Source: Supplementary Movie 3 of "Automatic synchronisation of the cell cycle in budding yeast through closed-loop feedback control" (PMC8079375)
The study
The authors grow engineered budding yeast (S. cerevisiae) in a microfluidic chamber, switch the medium by computer, and test ways of controlling the timing of the cell cycle across a population.

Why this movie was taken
It is an open-loop test, with medium pulses on a preset schedule and no feedback. The "non-cycling" strain lacks CLN1-3 and carries CLN2 under a methionine-repressible promoter, so it is designed to start the cycle only without methionine. Methionine-free (-MET) pulses come every 150 min; the paper states 30 min each, although the plotted pulses look nearer 20 min. Top left: phase contrast, cells in a monolayer chamber. Top right: fluorescent reporter, shown in cyan; in this strain, YFP from the CLN2 promoter, expected to peak in late G1. Below, against time: mean fluorescence (a.u.), budding index (B.I., estimated % of cells in S-G2-M, computed from YFP), and medium input (+MET or -MET). Images every 2 min; axis 0-1000 min; 40x objective, no scale bar.

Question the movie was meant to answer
How do the cells, their reporter signal and the budding index behave over time under this pulse schedule?

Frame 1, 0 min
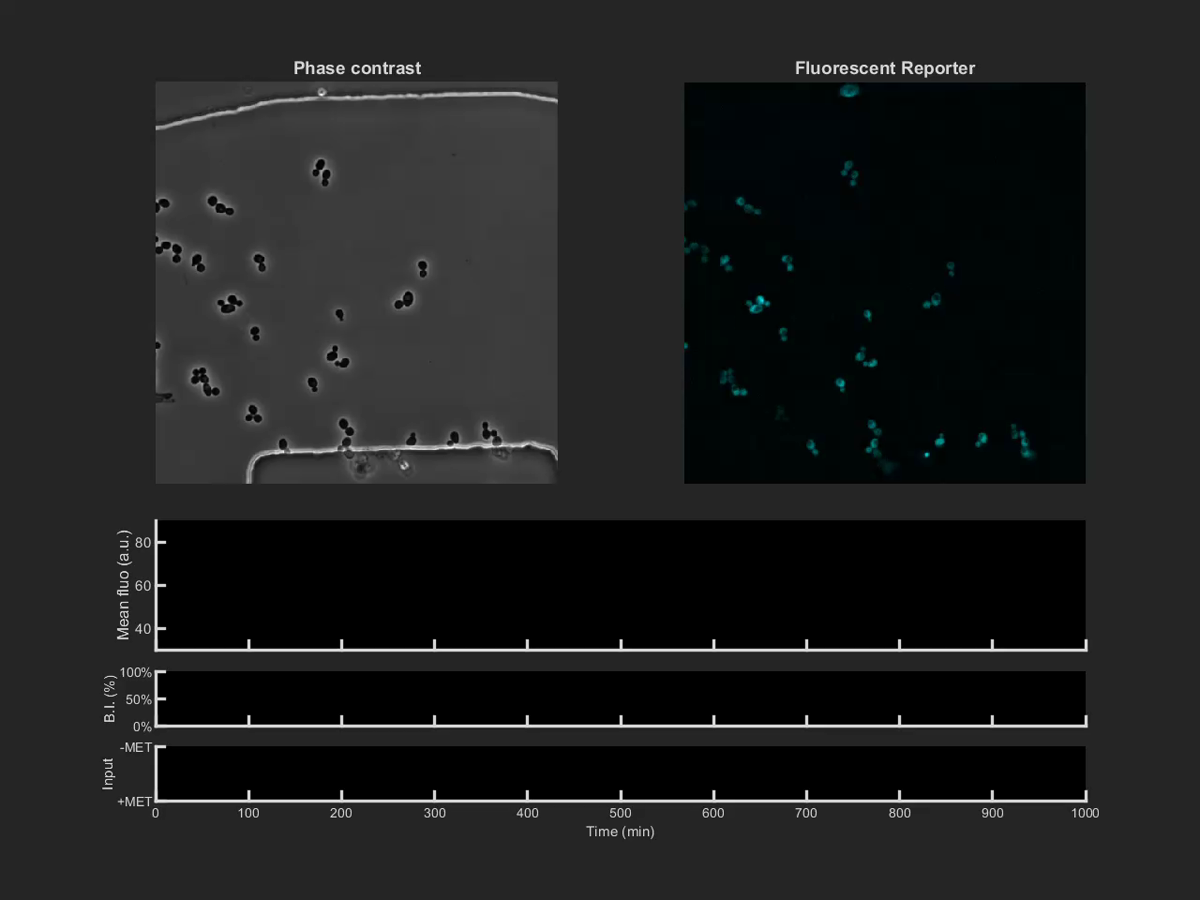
These budding yeast have been stripped of the three G1 cyclins, CLN1-3, that normally activate the kinase Cdc28 (Cdk1) at Start, the commitment point in late G1. Their only remaining G1 cyclin supply is CLN2 on a methionine-repressible promoter. Without methionine, cells should make Cln2, pass Start, bud and replicate DNA; with methionine they should wait in G1 while still growing in mass, because the block is on division, not biosynthesis. YFP from the CLN2 promoter reports the late-G1 transcription programme, which in wild-type yeast is driven by SBF/MBF once the repressor Whi5 is inactivated. The experiment asks whether methionine-free pulses on a fixed 150 min schedule can bring the population into step without feedback.

At the start the chamber is sparsely seeded, and most cells sit in pairs or small clusters. Many bear attached buds, from small to nearly mother-sized, so the population does not look like a uniform G1 arrest; it is probably spread across the cycle, although some pairs may be divided cells that have not separated. Nearly all carry YFP at differing brightness, which fits mixed phases, but stable YFP left from earlier expression would look similar. No fluorescence, budding-index or medium trace has been drawn yet.

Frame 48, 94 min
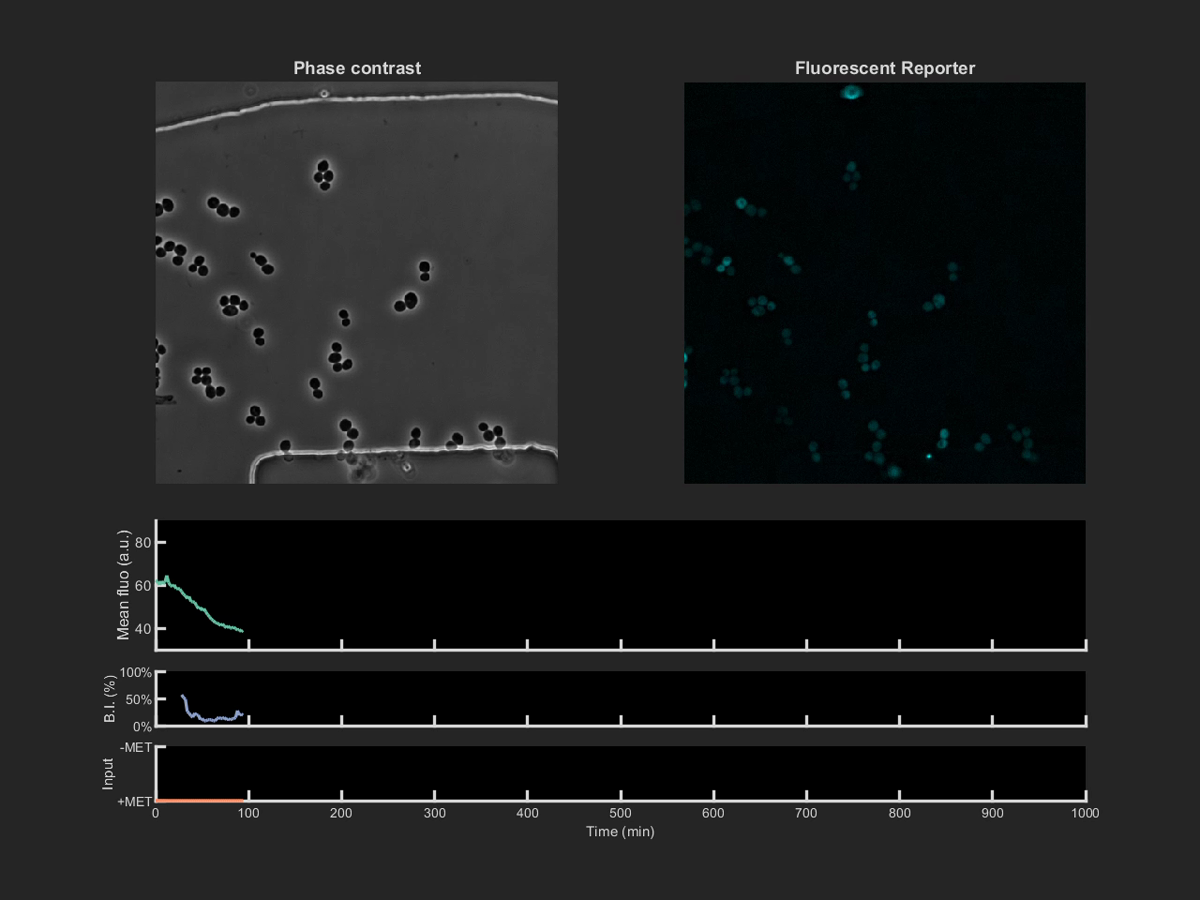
Under continuous methionine, the population is draining out of the cycle and probably collecting in G1. With CLN2 repressed, cells already past Start can finish S-G2-M on their mitotic cyclins, but their progeny cannot easily begin another round. That fits the phase-contrast view: many small buds have grown to nearly mother size, cells have enlarged, and few new buds appear. Biosynthesis therefore continues while entry into the cycle is largely blocked.

Mean YFP falls from just above 60 to about 39, flattening only at about 85-90 min, as expected if late-G1 transcription has stopped and existing YFP is lost by turnover and growth dilution; bleaching could add to it. The budding index drops from about 55% to 10-15% by 50 min and is back near 20% by 94 min, but being computed from YFP it is not independent evidence of division, and touching pairs may already have divided.

The block looks incomplete. A few cells stay bright, and in one pair toward the left a cell that holds its YFP while others fade starts a new bud between about 70 and 82 min, perhaps from leaky CLN2 or residual Cln2.

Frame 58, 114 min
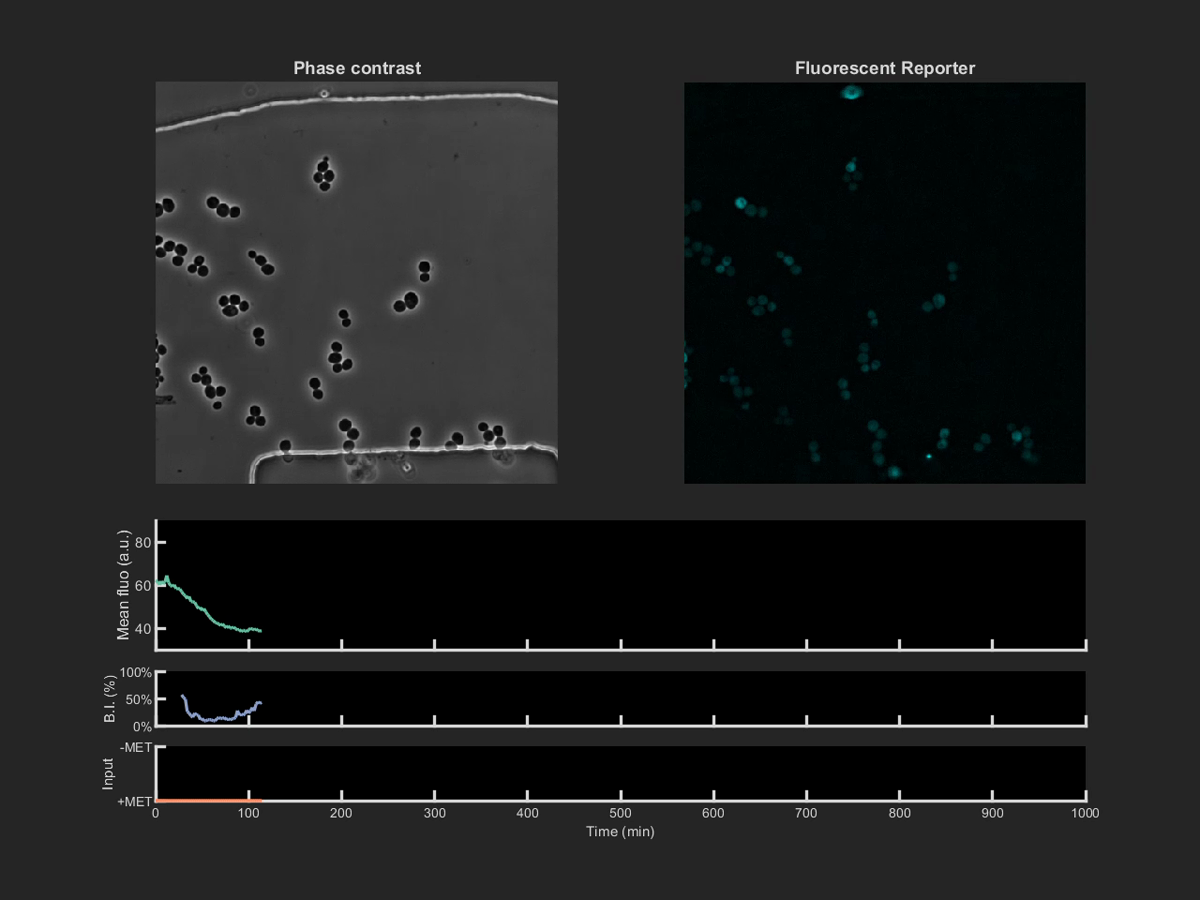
A minority of cells now appears to be slipping through Start although methionine is still present and no pulse has arrived. In the uppermost cluster, the top cell brightens in YFP and pushes out a small bud, matching late-G1 transcription followed by bud emergence. A few other cells also brighten, including one in the trio near the upper left, while some formerly bright cells dim. These opposing changes probably hold mean YFP near 39-40: the plateau hides asynchronous cells rather than a uniformly silent population. Slow, leaky CLN2 expression reaching threshold in larger cells is one plausible cause.

The budding index climbs from about 20% to just above 40%, yet few new buds are visible. Some escape is real, but the YFP-based estimate may exaggerate it when the signal is low and flat.

In the lower-left group, a small cell comes away from its neighbours around 104 min, suggesting that at least some touching cells had already divided.

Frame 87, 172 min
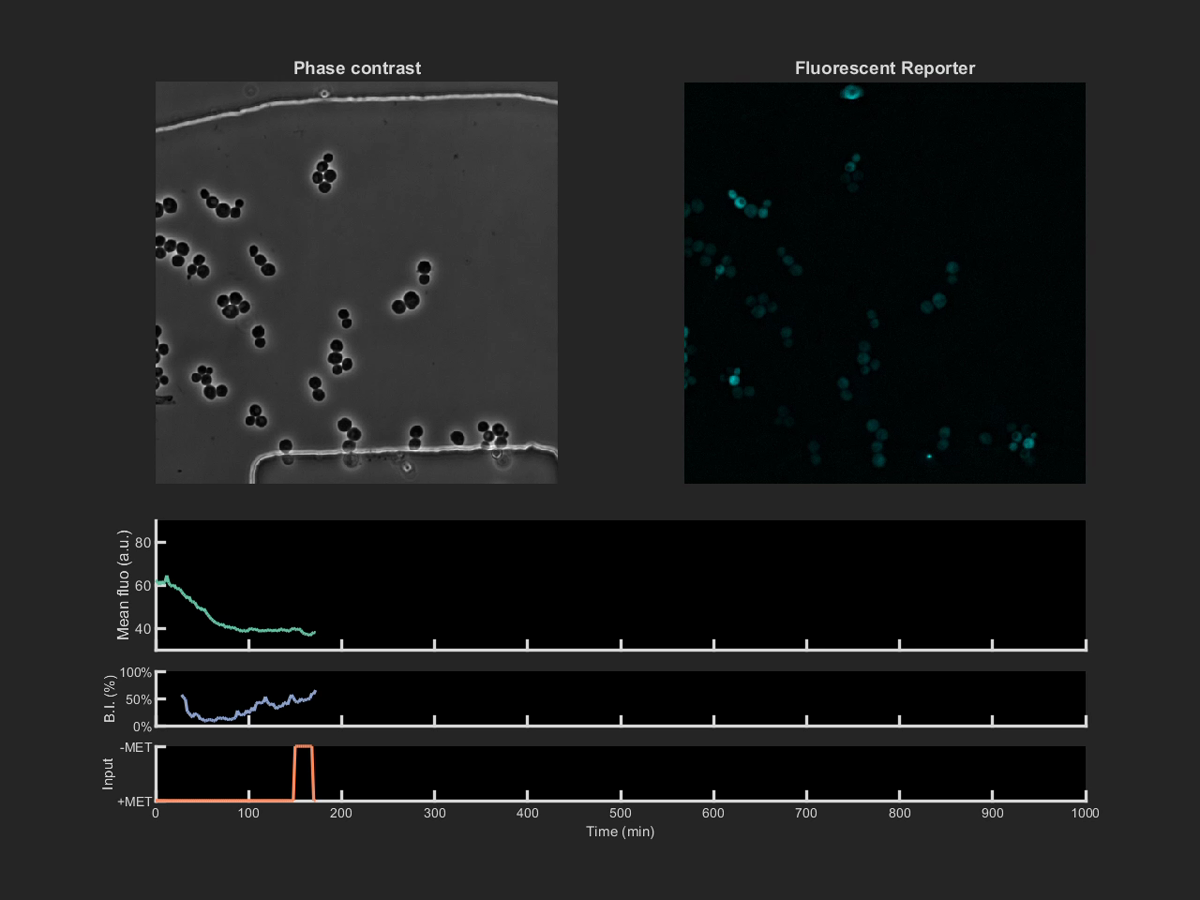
The first methionine-free pulse, plotted from about 150 to 170 min, has just ended, but most cells show no clear response yet. They stay dim in YFP and without new buds, which is expected this early: cells must deplete methionine, make Cln2 and activate Cdc28 before the reporter is transcribed and YFP matures. Mean YFP dips from about 39 to 37 and recovers only slightly, too little to call a response.

The clearest cycling cells are escapees that started before the pulse. In the upper-left trio, the bright cell was already budding by 144 min, and its bud and another on the trio have since grown. Bright cells in the lower-left group and near the lower wall also lit up by then. In the uppermost cluster, YFP fades as the bud enlarges, fitting late-G1 expression that shuts off after Start.

The budding index swings between about 35% and 55% before the pulse, then reaches about 65%, more than visible budding supports.

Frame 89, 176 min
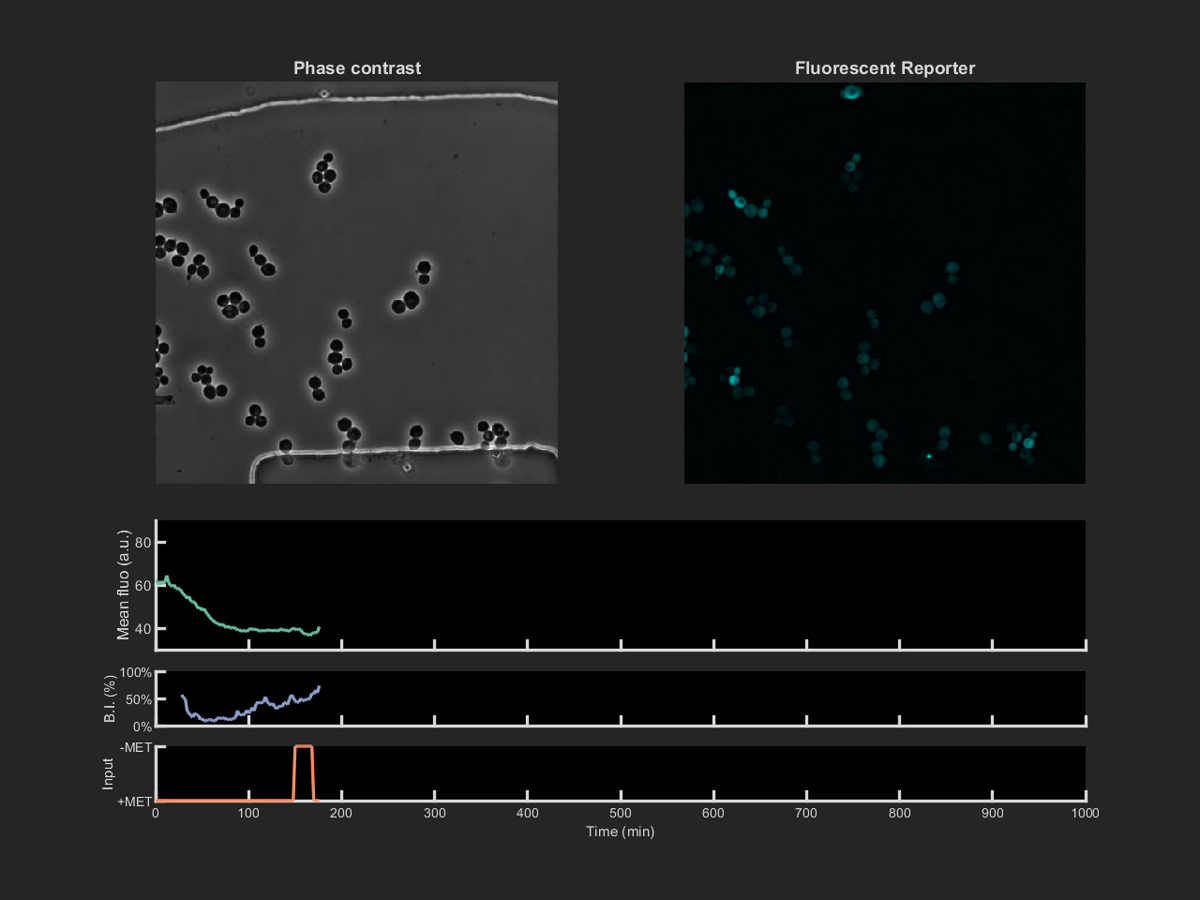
The population is starting to answer the pulse. Tiny buds now show on several cells that were unbudded when methionine was removed, including the upper cell of the right-hand pair, a cell close to the left margin and a lone cell beside the lower wall. Mean YFP climbs only from about 38 to 40, regaining the pre-pulse plateau, and the same escapees remain brightest, so these first buds emerge before most cells visibly brighten. The brief dimming of every cell at 174 min is an imaging effect, since the measured mean does not fall.

The timing, about 26 min after methionine was removed, suits a pulse response. In earlier work the MET3 promoter followed methionine removal by about 17 min and Venus needed about 18 min to half-mature, so a YFP reporter should trail Start (PMC2194624). Methionine is back, so CLN2 transcription should soon shut off, and Cln2 itself has a half-life of about 10 min (PMC5221467). In that earlier work cln1-3 MET3-CLN2 cells all progressed after a 20 min pulse (PMC2194624), so a broad response could follow even without the native CLN1/2 feedback.

The budding index is already about 70%, well above the share of cells with visible buds.

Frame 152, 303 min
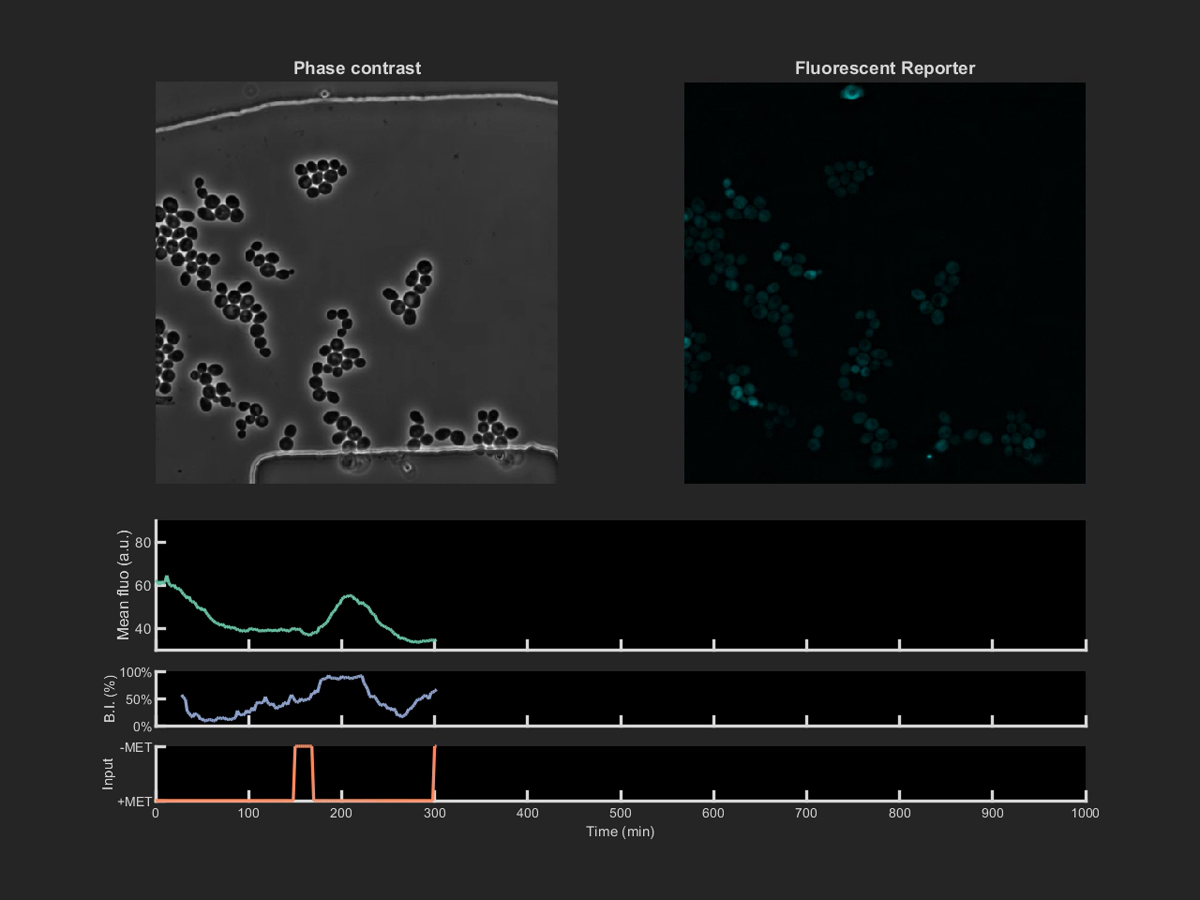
Most of the population has now passed Start together and run through a cycle, all set off by one brief pulse. YFP brightens across nearly every cluster, its mean peaking near 55 about 58 min after methionine was removed, and small buds stand on cells in almost every cluster by 182-196 min. These buds keep growing after methionine returns, as expected once Cln2-Cdc28 has committed a cell and later cyclins take over.

YFP then fades to about 34 by 280 min, probably because mitotic Clb-Cdk1 shuts off SBF, as in wild type, and growth dilutes the protein. Buds approach mother size, but phase contrast cannot show when each pair divides.

The budding index holds near 90%, then falls to about 18% by 265 min. Its rebound to 65% comes with flat YFP and few new buds, so it looks overestimated there. A few escapees persist, including a bright cell with a tiny bud in the mid-left chain. The second pulse is only starting, so it cannot explain them.

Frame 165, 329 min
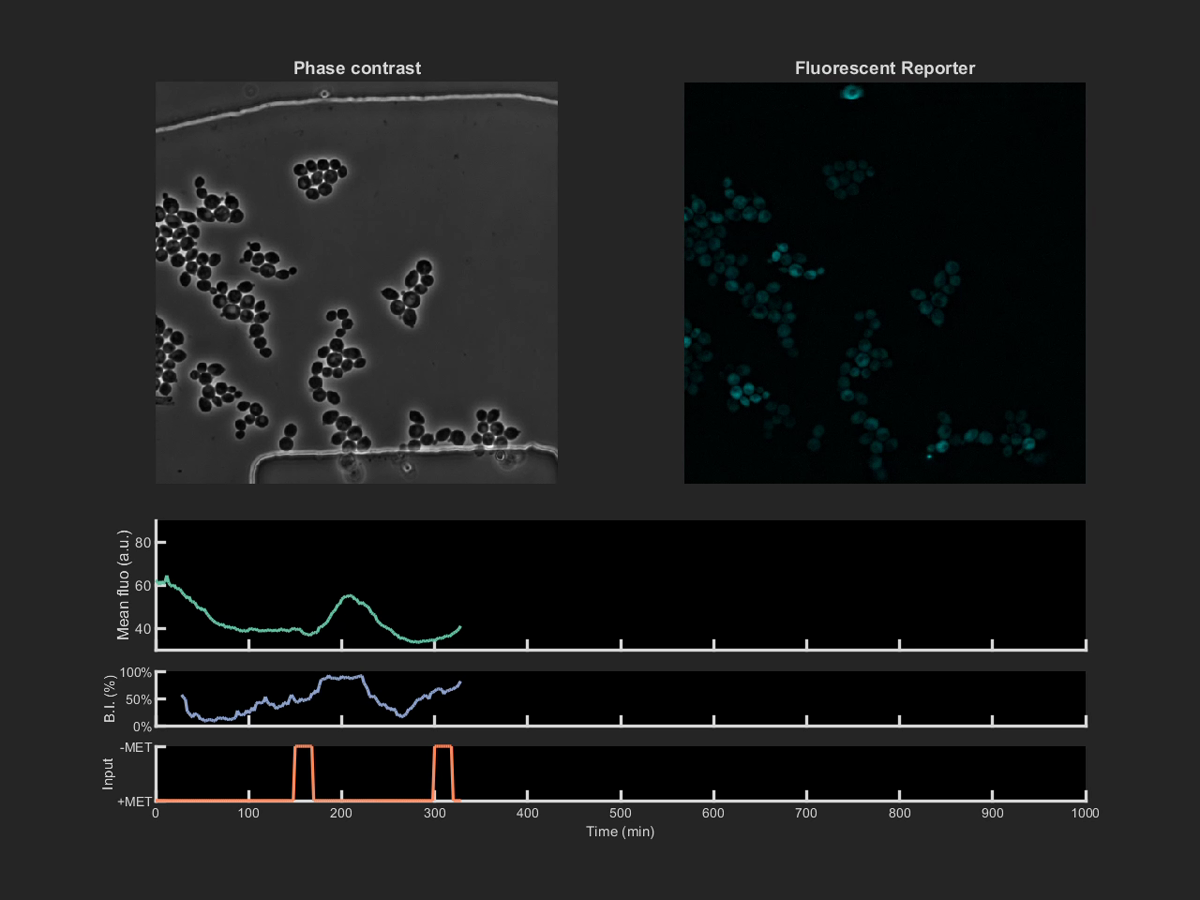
The population is answering the second pulse, with cells that escaped the methionine block running slightly ahead. Methionine was removed from about 300 to 320 min, and by 329 min small pointed buds have appeared on many cells in the left-hand mass, the mid-left groups and the right-hand cluster that carried none at 303 min. Mean YFP climbs from about 34 to 41, steepening toward the end, as newly made Cln2 activates late-G1 transcription and fresh YFP matures. The first part of the rise starts almost as the medium changes, too early for the pulse to explain, so escapees probably supply it.

The brightest cells are still a minority. In the small mid-left group, the already bright cell enlarges its bud, and a neighbour brightens strongly and bears a small bud. Cells in the lower-left group and one beside the lower wall also brighten, whereas the uppermost cluster stays dim and without clear new buds. Such unequal timing probably reflects different cell sizes or cycle phases when methionine was removed.

The budding index reaches about 80%. Buds are visibly emerging about 29 min after methionine removal, at a similar delay to the first pulse, so this rise is only partly ahead of visible budding.

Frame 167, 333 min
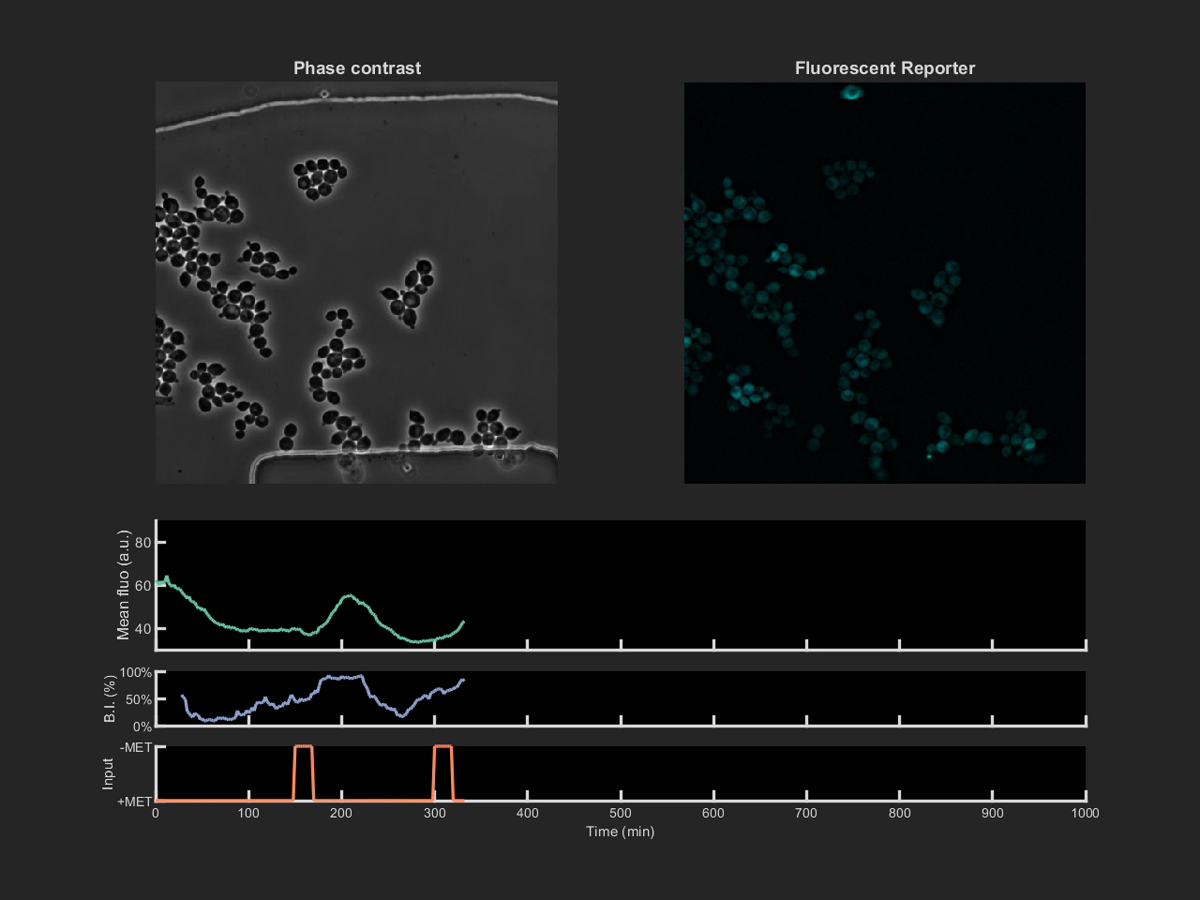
The population's late-G1 response to the second pulse is gathering pace, although methionine has been back for about 13 min. Buds seen at 329 min have lengthened in the left-hand mass and the right-hand cluster, cells beside the lower wall now bear buds too, and the uppermost cluster, until now unresponsive, shows its first small bud. Mean YFP rises from about 41 to 43, somewhat more steeply than it climbed after the first pulse at a similar delay. Bud emergence and YFP rising together across clusters show that the pulse, and not only earlier escape, now drives entry into the cycle. The continued rise probably combines SBF-driven transcription in cells that made enough Cln2 with maturation of YFP already synthesised; the mean cannot separate the two.

The same mid-left, lower-left and lower-wall cells remain brightest. The brief dimming of all cells at 331 min is an imaging effect, since the measured mean keeps rising. The budding index reaches about 85%, now with buds emerging on much of the population to match part of it.

